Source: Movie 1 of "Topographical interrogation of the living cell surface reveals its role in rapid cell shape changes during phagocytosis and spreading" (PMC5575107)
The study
The authors bleach a fluorescent dye in part of the plasma membrane of living human blood neutrophils and measure its recovery at small sites at set distances inside the bleached zone, to obtain information about cell surface topography.

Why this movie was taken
The text cites it with Fig. 2a as a test of the method on the extended, flattened tail of a spread, motile neutrophil. The membrane is stained with the lipophilic dye DiI (red). Confocal imaging at 37 °C, 543 nm excitation; a defined region is bleached with a 488 nm laser (1 s pulse in the methods). The figure's data include a second bleach of the tail. Single panel; the printed clock runs from 0 to about 98.6 s over 347 frames. Printed scale bar 2.5 µm; the first and last frames show different views, so the bar may not hold throughout. The lower part of the last frame is blank. The caption gives only "Movie 1", and no label marks the tail.

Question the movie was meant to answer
After bleaching, does DiI fluorescence change within the bleached zone, and if so where and when?

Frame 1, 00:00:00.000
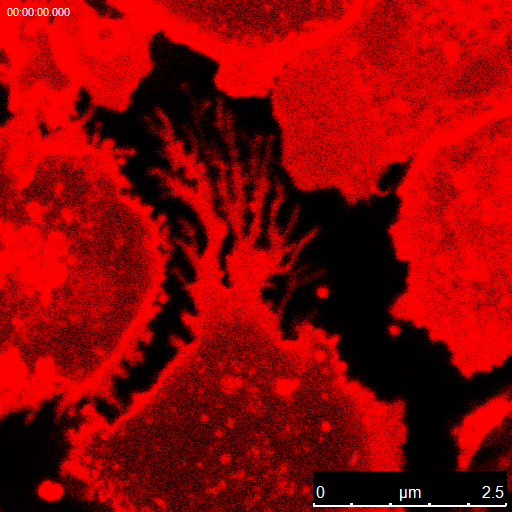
These are living human neutrophils spread on a surface, each enclosed by a plasma membrane carrying the lipophilic dye DiI. In crawling neutrophils, actin pushes the front forward while myosin contraction pulls in the rear, which can stay stuck and stretch into a thin tail with retraction fibres. The lower central cell fits this: its body narrows to a neck that fans into fine, branching strands on the cell-free substrate, probably the tail, although one frame cannot show which way it is moving.

Neutrophil surfaces are typically wrinkled, holding spare membrane for spreading and phagocytosis. DiI diffuses within the bilayer, so after bleaching, unbleached dye should enter from the zone's edge and reach deeper sites later. Folds lengthen that path and should delay arrival; a stretched, flattened tail should offer a more direct route, making it a useful test.

No bleached zone is evident yet: DiI labels the neck and strands continuously with the body. The body's interior is dimmer than its rim, as expected where the optical section passes through cytoplasm, while the bright spots inside are probably internalised membrane. Neighbouring cells' broad, evenly labelled sheets are probably thin lamellae. The brightest areas look saturated, so they may hide differences in membrane amount.

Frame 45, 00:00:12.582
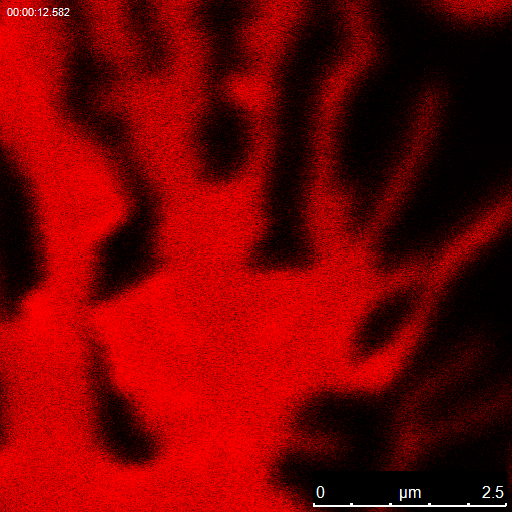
The tail holds its shape over these 12.6 s, so it is probably still firmly anchored. The apparent growth is a zoom of roughly fourfold onto the tail, not spreading. The strands keep their branch points and the gaps between them persist, with no clear retraction or extension, as expected if adhesions hold the strands against any pull from the body.

The neck continues into a thin sheet that DiI labels fairly evenly, without the dim interior seen in the body. The upper and lower membranes probably lie so close together that one optical section collects both. The finest strands look fainter, probably because they hold less membrane within the focal volume.

No bleached zone has appeared. The sheet offers dye a broad route, while the gaps would force it around them and strands could be refilled only along their length. The unchanged scale bar fits this close view better: at the first view it would make the cell body only about 4–5 µm wide, too small for a spread neutrophil.

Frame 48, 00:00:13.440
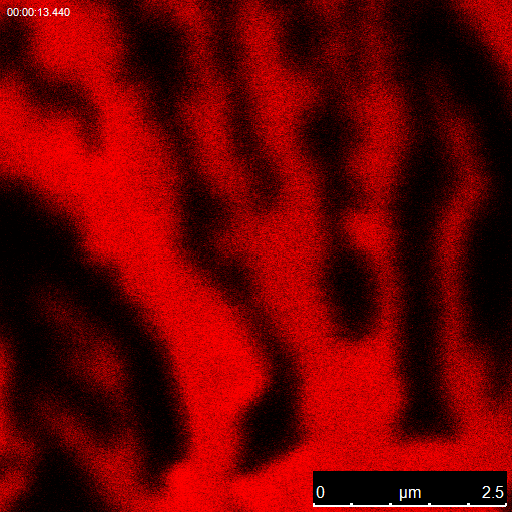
The tail has not visibly moved or remodelled in this 0.86 s. The strands, the gaps and the notched edge of the sheet all shift together by nearly 3 µm, if the scale bar holds here. Neutrophils typically crawl at about 0.1–0.3 µm per second, so this is almost certainly the field being re-aimed; slight stretching of the gaps could come from scanning while it moved. The preserved branch points still fit an anchored tail, though so brief an interval is a weak test.

The new view shows more of the fan. One broad strand curves away from the sheet and divides, while fainter strands lie beside it over bare substrate. The broad strand is labelled about as strongly as the sheet, so it probably holds closely apposed upper and lower membranes; the faint ones probably hold less membrane or lie partly out of focus.

DiI shows no bleached zone yet, so dye movement remains untested.

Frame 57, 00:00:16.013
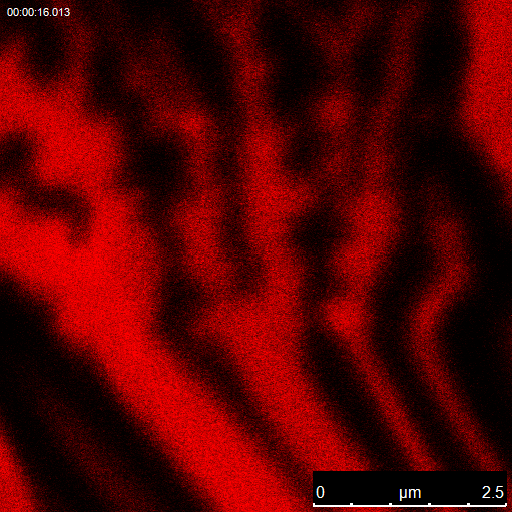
The tail is still holding its shape. While the view stays nearly still, from about 13.7 to 15.2 s, its broad strand, the joining sheet and the enclosed gaps barely change, a better test of anchoring than the last interval, though still short. Adhesions are probably holding it.

The strands seem to straighten and run parallel only in the last 0.9 s, and this is almost certainly not tension pulling on the tail. Separate strands, and the bare gaps between them, lean together in the lower half, while the upper branches and the hooked gap in the broad strand keep their form. That pattern fits the field being moved during the line-by-line scan, so the apparent opening of the oval gap is no evidence that the sheet tore.

DiI still labels the strands with no bleached patch, so dye diffusion remains untested. The broad, bright membrane beyond the outermost strand probably belongs to a neighbouring cell, across a dark gap.

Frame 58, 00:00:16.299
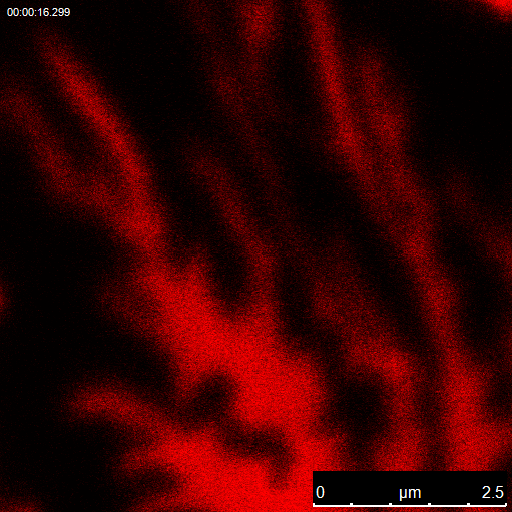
The tail has almost certainly not moved or lost membrane in this 0.29 s. The hooked gap in the broad strand and the rounded gap beside it keep their form and spacing while both shift by about 4 µm, if the scale bar holds. That is far faster than a neutrophil crawls, so the field is again being re-aimed. The dark area that replaces part of the broad strand is therefore probably bare substrate brought into view, not bleached membrane.

The new view follows the fan farther. The broad strand splits into two thinner branches, and another arm curves out over the substrate. DiI fades along several of them, probably because they narrow toward their ends and hold less membrane or rise out of focus. Dye could refill such branches after bleaching only from their connected base, unlike the joined sheet. DiI shows no discrete bleached zone, so recovery remains untested.

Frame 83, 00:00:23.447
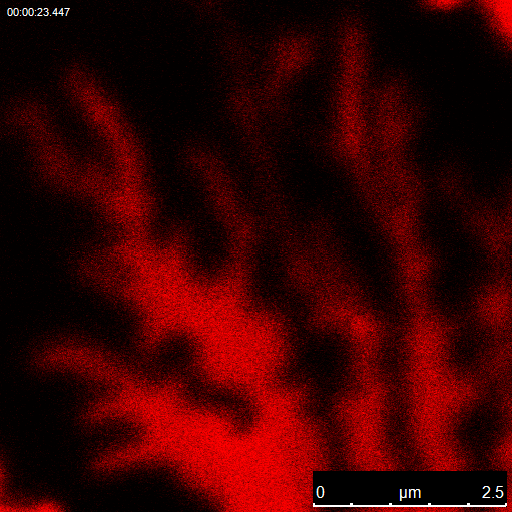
The tail is still anchored and keeps its shape. From about 18.6 s the view is nearly steady, and the forked outer arm, the hooked gap and the short side fingers look much the same almost 5 s later, the longest test of anchoring so far.

The near-disappearance of DiI, deepest at about 21.7 s, is almost certainly a loss of focus, not bleaching. Strands, sheet and the neighbouring cell's edge all dim together from about 21.2 s while their outlines blur, then regain roughly their earlier, still soft appearance by 23.4 s. DiI diffusing at typical membrane rates (about 1 µm² per second or less) could hardly refill these narrow arms, microns long, within two seconds.

Even the sheet fades, which fits a flat tail with little membrane beyond this focal plane. The faint strands fade along with the rest rather than sharpening, so thinness explains their dimness better than lying in that out-of-focus direction. No bleached zone has appeared, so diffusion remains untested.

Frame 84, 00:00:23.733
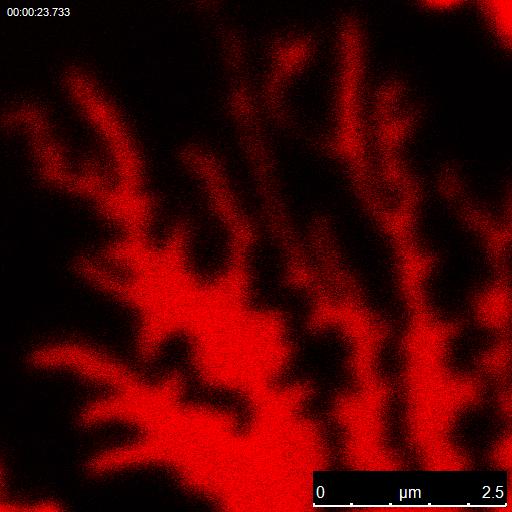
The tail has almost certainly not gained membrane or remodelled in this 0.29 s. DiI brightens along the strands and sheet while their edges sharpen and the gaps between them darken, all in unchanged positions. That is focus improving beyond what it was before the dip, whereas dye flowing in would brighten the strands without emptying the gaps.

The faint strands over bare substrate sharpen along with the sheet, so most of the fan probably lies nearly flat at one height, as expected of a tail stuck to the glass. A few remain dim, probably because they hold little membrane. As they sharpen, the narrow arms measure about 0.2–0.3 µm across, at the optical limit, so the real processes may be thinner, like retraction fibres.

DiI still shows no bleached zone, so diffusion remains untested; such focus changes could mimic recovery later.

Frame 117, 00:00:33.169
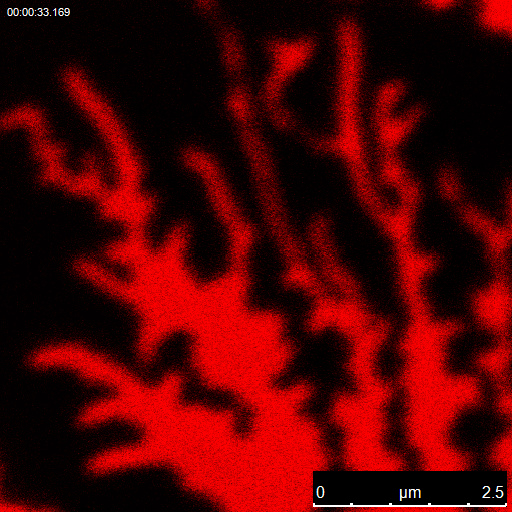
The tail is holding still, in the strongest test of anchoring so far. Once focus has fully returned by about 25.2 s, strand tips and forks stay in place for 8 s, while a neutrophil crawling at typical speed would cover roughly 1–2 µm. Only the hooked gap in the sheet shifts, its blind end creeping about 0.1 µm toward the body, so the sheet may be remodelling slightly. Adhesions probably hold the fan, though with the cell body out of view we cannot tell whether the cell is pulling on it.

Sharp focus shows that a bright curved process joins its upright neighbour only through a thin bridge, carrying about a fifth of the neighbour's DiI, and that a small loop encloses bare substrate. Dye could therefore reach some strands by more than one route, but the curved process perhaps only through that narrow link. The long faint strand remains dim although it looks about as wide as its brighter neighbours. That supports its holding little membrane, its true width probably blurred by the optics.

DiI in these unsaturated strands shows no marked fading, so imaging alone bleaches little here. No bleached zone has appeared, but this steady stretch gives a useful baseline.

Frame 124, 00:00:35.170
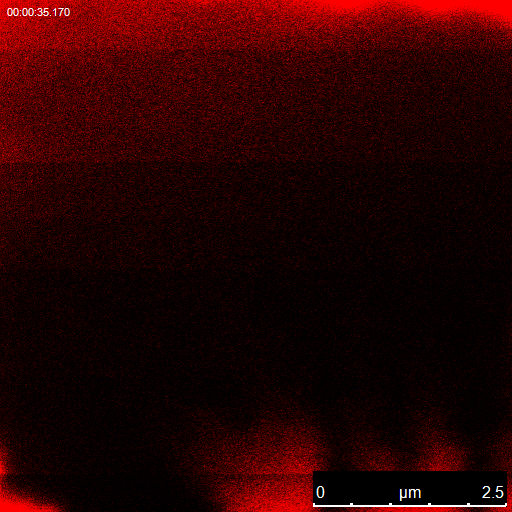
The bleach has now been delivered, destroying DiI's fluorescence across most of the fan while probably leaving the membrane in place. DiI flares at 33.46 s as the strong laser excites it, then the strands fall to faint traces in their old positions by 33.74 s. Focus loss would not begin with a flare, and imaging alone caused no such fading. The remaining haze is probably out-of-focus dye excited by the same laser, because it drops in steps partway through the scan at 35.17 s, as the laser shuts off.

DiI persists in the sheet and the bases of two strands where they lead back toward the body, fading over roughly 1 µm into the dark zone. This glow dims quickly at first, then by only about a quarter from 34.3 to 34.9 s. Fresh dye diffusing from the body probably offsets part of the bleaching there, although a graded beam edge could look similar. The isolated tips have no such nearby supply. Recovery can be judged only from here on.

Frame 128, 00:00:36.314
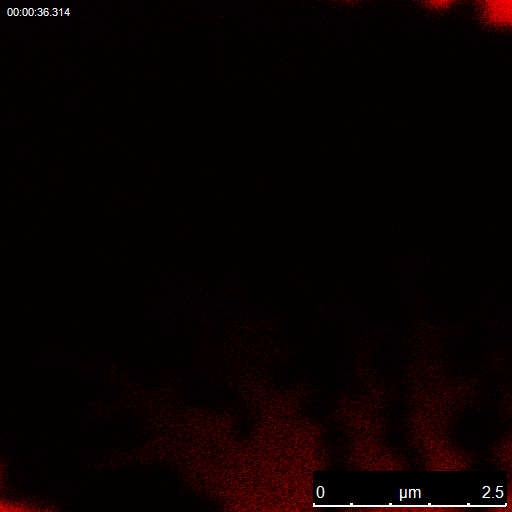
DiI is now re-entering the bleached tail from the side leading back to the body, the first recovery in this movie. The bleaching laser's haze has gone by 35.46 s, leaving only a weak glow in the sheet and strand bases. Over the next 0.86 s these brighten steadily and the visible limit of DiI moves roughly 1–2 µm outward, faintly reaching the sheet's side arms, while the far fan stays dark.

This is probably lateral diffusion of unbleached dye through the bilayer. The distance fits a coefficient of a few tenths to about 1 µm² per second, although the visible limit depends on detection. The gaps and the sheet's hooked notch stay dark as membrane around them refills, arguing against refocusing or tail extension. The neighbouring cells' margins, dimmer than before the pulse, brighten over the same second, so the laser probably caught them too and their own dye is refilling them. The outward spread also supports dye supply from the body during bleaching, but a graded beam edge may have contributed to the starting gradient.

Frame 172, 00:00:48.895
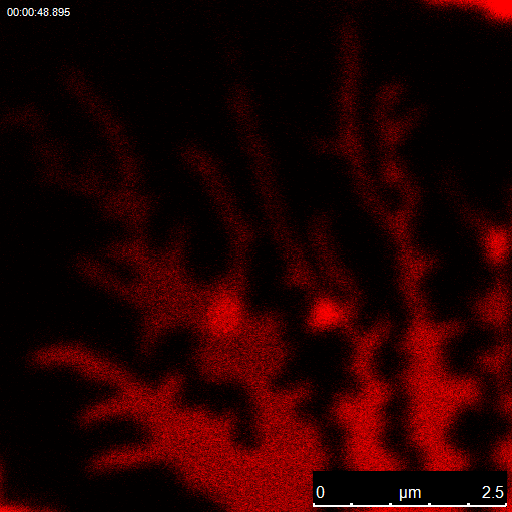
Unbleached DiI has now spread through nearly the whole bleached tail, nearest membrane first. The sheet and its lower arms are clear by 38.3 s, thin strands emerge faintly by 40.6 s, and several far tips are visible by 42.6–44.6 s. Dye reaching about 5–6 µm within roughly 7 s suggests diffusion near 1 µm² per second, if the scale bar holds.

Forks, most gaps and the small strand loop reappear in place, so most connections survived. The exception is the curved process: it holds only about 1% of its pre-bleach DiI, while the upright strand it joins has regained nearly a quarter and even the bridge's base has refilled. The thin bridge probably throttles diffusion into it, though damage to that link is possible. The sheet beyond the notch stays dimmer than the basal sheet, probably because dye must pass through narrowed connections; the hooked gap there deepens about 0.1 µm toward the body.

Three compact spots break the gradient, outshining membrane nearer the source. Two did not stand out before the bleach, yet have regained about 90–100% of their earlier DiI while other strands remain at roughly a quarter to two-thirds. They have therefore probably gained membrane since, as folds, small blebs or swellings, possibly laser-induced. Saturation hid the third site earlier.

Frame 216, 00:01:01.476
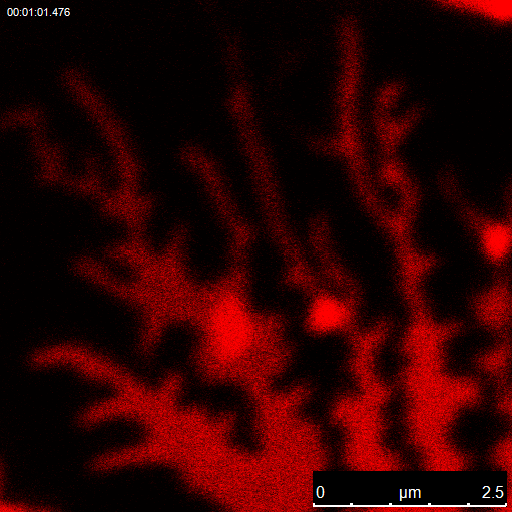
The tail is still refilling with unbleached DiI, but more slowly and mainly in its outer parts. The basal sheet gains little more than a tenth, while the sheet beyond the notch gains about half, the far upright strand roughly doubles and the outermost hooked arm becomes continuous. As the body-to-tip gradient flattens, less dye should flow outward. The curved process now shows faintly in its old place at about 5% of its pre-bleach DiI, against about half in the strand feeding it. It is therefore probably still connected, filling slowly through its thin bridge. Forks and loop stay put and most gaps remain dark, so neither refocusing nor tail movement explains the gain.

The bright spot in the sheet appears to be remodelling as well as refilling. From about 53 s it lengthens toward the body, from roughly 0.6 to 0.85 µm, while its outer end stays nearly fixed and the hooked gap's end creeps a little farther that way. In a pre-existing fold, dye from the body would normally fill the near side first, so growth in that direction favours a swelling bleb or gathering fold. The other two spots brighten in place and now exceed their pre-bleach signal, which refilling alone cannot do. They must hold more membrane than before. Laser damage remains a possible trigger.

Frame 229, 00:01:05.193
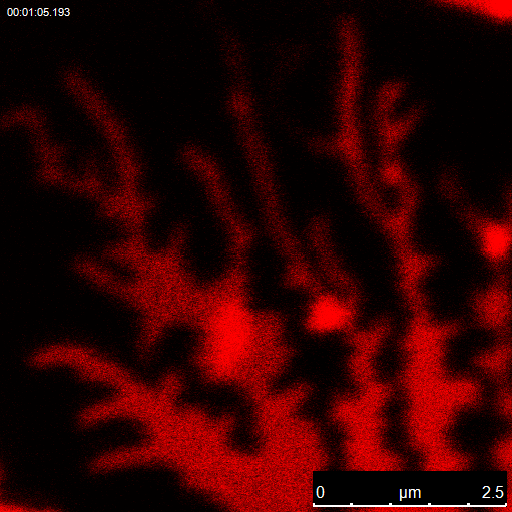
The tail's base is now close to steady, but its far parts are still refilling: over these 3.7 s DiI in the basal sheet and strand bases gains only 3–4%, the sheet beyond the notch about 7%, and the far strands about 12%. The body-to-tip supply has therefore not yet levelled out. The far strands' dimness may partly reflect this unfinished filling, as well as holding less membrane. The curved process beyond its thin bridge has risen only to about 7% of its pre-bleach DiI, against more than half in the strand that feeds it.

The elongated spot in the sheet continues its local remodelling. It reaches about 0.1 µm farther toward the body, mostly in the first 2 s, while the forks around it hold still; its outer end hardly moves. A bleb or fold spreading along the anchored sheet would explain this better than refilling, which should reach the body side first. The spot beside it changes outline only slightly, and the farther one barely changes.

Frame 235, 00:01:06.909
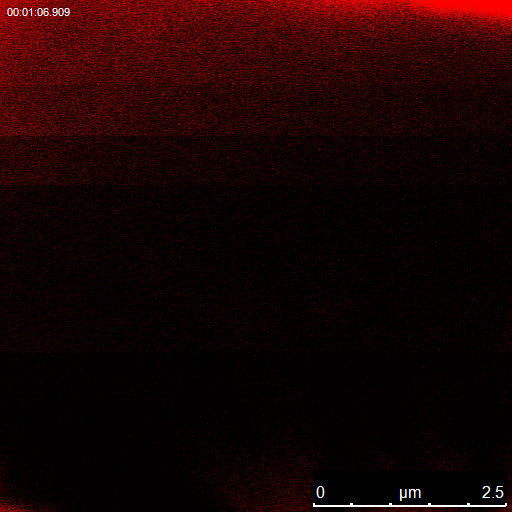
A second bleach has now destroyed most of the DiI fluorescence that had refilled the tail, resetting it for another recovery test. DiI flares from partway through the scan at 65.48 s, then the sheet and strands are nearly gone one scan later. The far strand ends outlast them by one scan, almost certainly because the sweeping laser had passed them before switching on, not because they were resupplied.

The compact spots leave only traces at 65.77 s and are essentially lost by 66.34 s, so they were not protected from the laser. Their brief persistence fits extra membrane holding more dye. If they refill with the sheet, they are probably continuous with the plasma membrane; sealed vesicles should stay dark.

A weak glow again persists at the basal sheet and strand bases, retreating and then dimming only slowly, by about a fifth from 66.05 to 66.62 s, as if incoming dye offset part of the bleaching, though a graded beam edge remains possible. The stepped fall in haze at 66.91 s probably marks laser shut-off; recovery cannot yet be judged.

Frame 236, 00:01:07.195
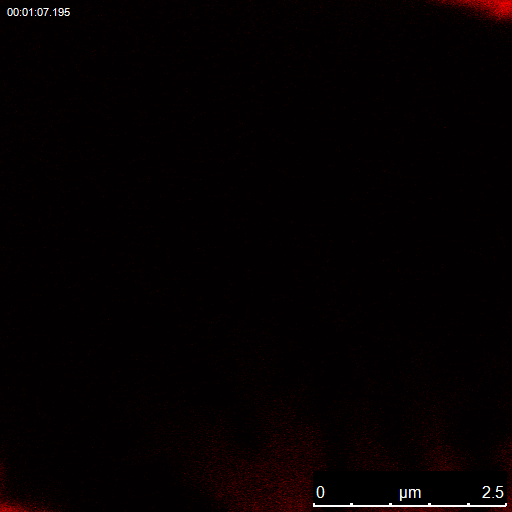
The bleaching laser is now off, so the tail is starting its second recovery with almost no fluorescent DiI beyond its base. The haze vanishes completely within one scan while the bleached strands stay dark, confirming that it was laser-driven rather than remaining membrane dye.

DiI grades outward along the basal sheet and strand bases, fading to a trace about 2 µm into the dark zone, while the gaps between them remain darker. The label therefore follows connected membrane. The outer part of the basal sheet is nearly twice as bright as a scan earlier, probably the first dye diffusing in from the body. At about 1 µm² per second, dye would spread roughly 1 µm in this 0.29 s, so much of the gradient probably formed during bleaching, through resupply or a graded beam edge.

The far strands and compact spots show no recovery yet. Dye has probably not reached them, so whether the spots connect to the plasma membrane remains untested.

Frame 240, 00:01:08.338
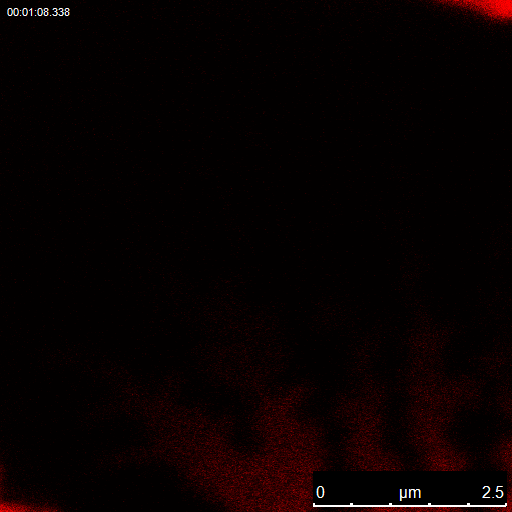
The tail is refilling a second time, as unbleached DiI diffuses in from the side leading to the body. Over this 1.14 s the basal sheet and strand bases brighten steadily, and the visible limit of DiI advances about 1 µm in the sheet and 1–2 µm along the outer broad strand. The gaps and notch stay dark, arguing against refocusing or tail extension. The neighbouring cells' margins brighten too, so the laser probably caught them and they are refilling from their own membrane.

The advance is similar to the first recovery, so the earlier bleach probably did not greatly alter DiI's mobility or break these membrane connections.

DiI drops abruptly where the sheet continues past the notch, while the broad strand at the same depth is clearly brighter and grades more smoothly. The same step appeared in the first recovery, so narrowed connections probably delay filling there, perhaps with less membrane contributing. A faint patch beyond the middle strand, probably one of the compact spots, roughly doubles from near background and outshines the membrane leading to it. It is therefore refilling, not just residual dye, which supports continuity with the plasma membrane. The far strands remain dark.

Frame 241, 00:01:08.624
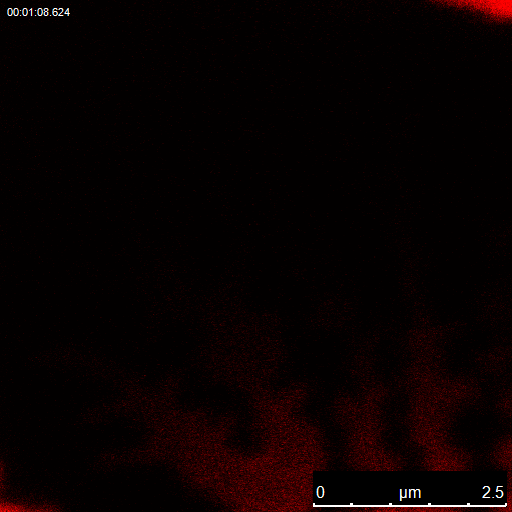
The tail is still in the early phase of its second refill, and one 0.29 s scan adds only a small step. DiI rises by about 10% in the basal sheet and a fifth in the outer broad strand, while its faint outer limit moves by only about 0.1 µm in most places, too little to separate from scan-to-scan noise. Diffusion near 1 µm² per second would predict about this much, because the advance slows as the gradient between body and tip becomes shallower.

The faint patch beyond the middle strand reappears at almost the same place, so it is real membrane signal rather than noise. It still stands out from the darker membrane around it, as a small fold or bleb holding extra membrane would, and its slight further gain fits continued refilling. The drop in DiI where the sheet continues past the notch also persists, while the far strands remain dark, so dye has probably not yet reached them in detectable amounts.

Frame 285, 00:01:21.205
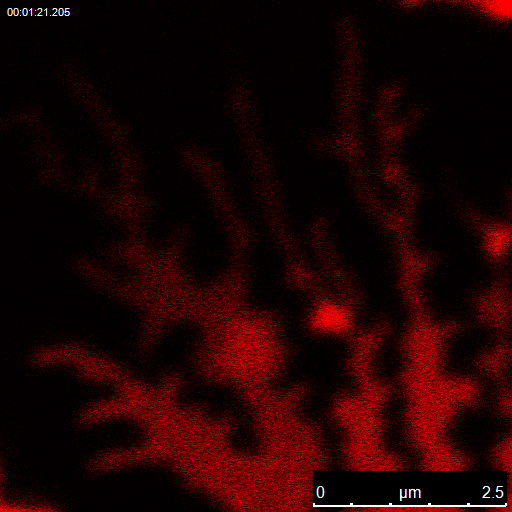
Unbleached DiI has now diffused through nearly the whole tail a second time. The sheet and its lower arms are clear by 70.6 s, several far strands emerge by 72.9 s, and most tips show faintly by 74.9 s, much like the first recovery's timing. At the same delay after the laser, the basal sheet and far strands are about a fifth dimmer than in the first recovery, so the body's supply of unbleached dye is probably partly depleted. The curved process again stays almost dark, at under 1% of its pre-bleach DiI, so its thin bridge probably limits filling in both tests.

The compact spots refill too, so they are probably continuous with the plasma membrane rather than sealed vesicles. The middle one roughly matches nearby sheet at 70.6 s, then outshines membrane nearer the source and keeps brightening, as a fold or bleb with more membrane to fill would. Both smaller spots again reach about 90% of their pre-bleach DiI while most strands hold far less.

The sheet just past the notch now forms a rounded patch, about 0.6–0.7 µm across and brighter than the base. It is probably the earlier elongated spot, but its centre lies nearly 0.2 µm closer to the body and the spot's former outer part is dimmer, so the extra membrane has probably shifted along the sheet.

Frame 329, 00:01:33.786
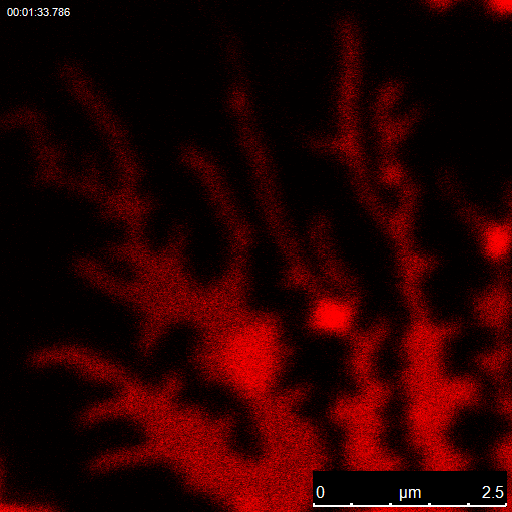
The tail is in the slow, late phase of its second refill, with DiI still accumulating mainly far from the body. The basal sheet gains under a fifth, while the far upright strand roughly doubles and the outermost hooked arm becomes continuous, about 27 s after the laser went off. Most gaps stay dark and the forks hold still, so this is mostly continuing diffusion. The curved process has only just become detectable, at about 2% of its pre-bleach DiI. The neighbouring cell's edge has drawn back, making it a poorer focus control.

The smaller compact spots now exceed their pre-bleach signal and the rounded patch keeps gaining although it already outshines the basal sheet, as folds or blebs holding extra membrane would. Two beads on the thin strands lie exactly where they did before bleaching, so they are probably stable small swellings.

The patch spreads about 0.25 µm toward the body, brightening over the rim of the hooked gap, which stayed dark through the first recovery. Refilling a fixed fold could not put membrane over a gap, so this favours a bleb or fold spreading along the sheet, as the elongated spot did before. The gap's blind end also creeps slightly toward the body.

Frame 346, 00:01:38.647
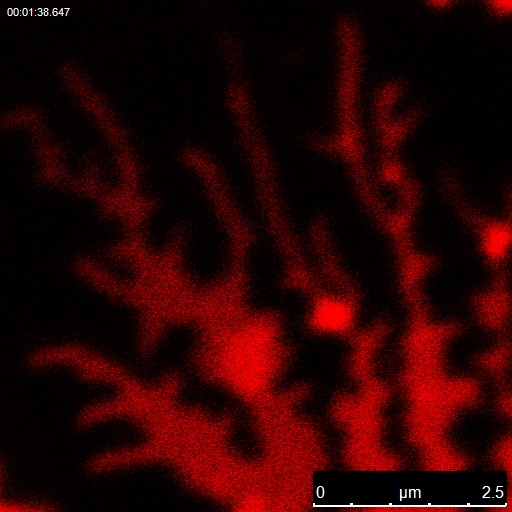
The tail's base is now near a second plateau, but its far parts are still refilling: over these 4.9 s, ending about 31 s after the laser went off, DiI gains about 4% in the basal sheet, 10% in the sheet beyond the notch and 11–16% in the far strands. The body-to-tip supply has therefore not quite levelled out. Forks, loop and most gaps hold their places, so the tail is still anchored.

The rounded patch and compact spots still outshine the basal sheet. The patch's overall outline barely changes, although its rim over the hooked gap brightens a little further. The smaller spots remain brighter than before the first bleach, as swellings that have gained membrane would, though the brightest is saturated. Both strand beads persist in place.

Across both tests, DiI returned first near the body and later at the tips, showing that most of the tail's membrane remained continuous and fluid. The curved process is the exception, still holding only about 3% of its pre-bleach DiI against about half in the strand beside it, probably because its thin bridge restricts the flow.

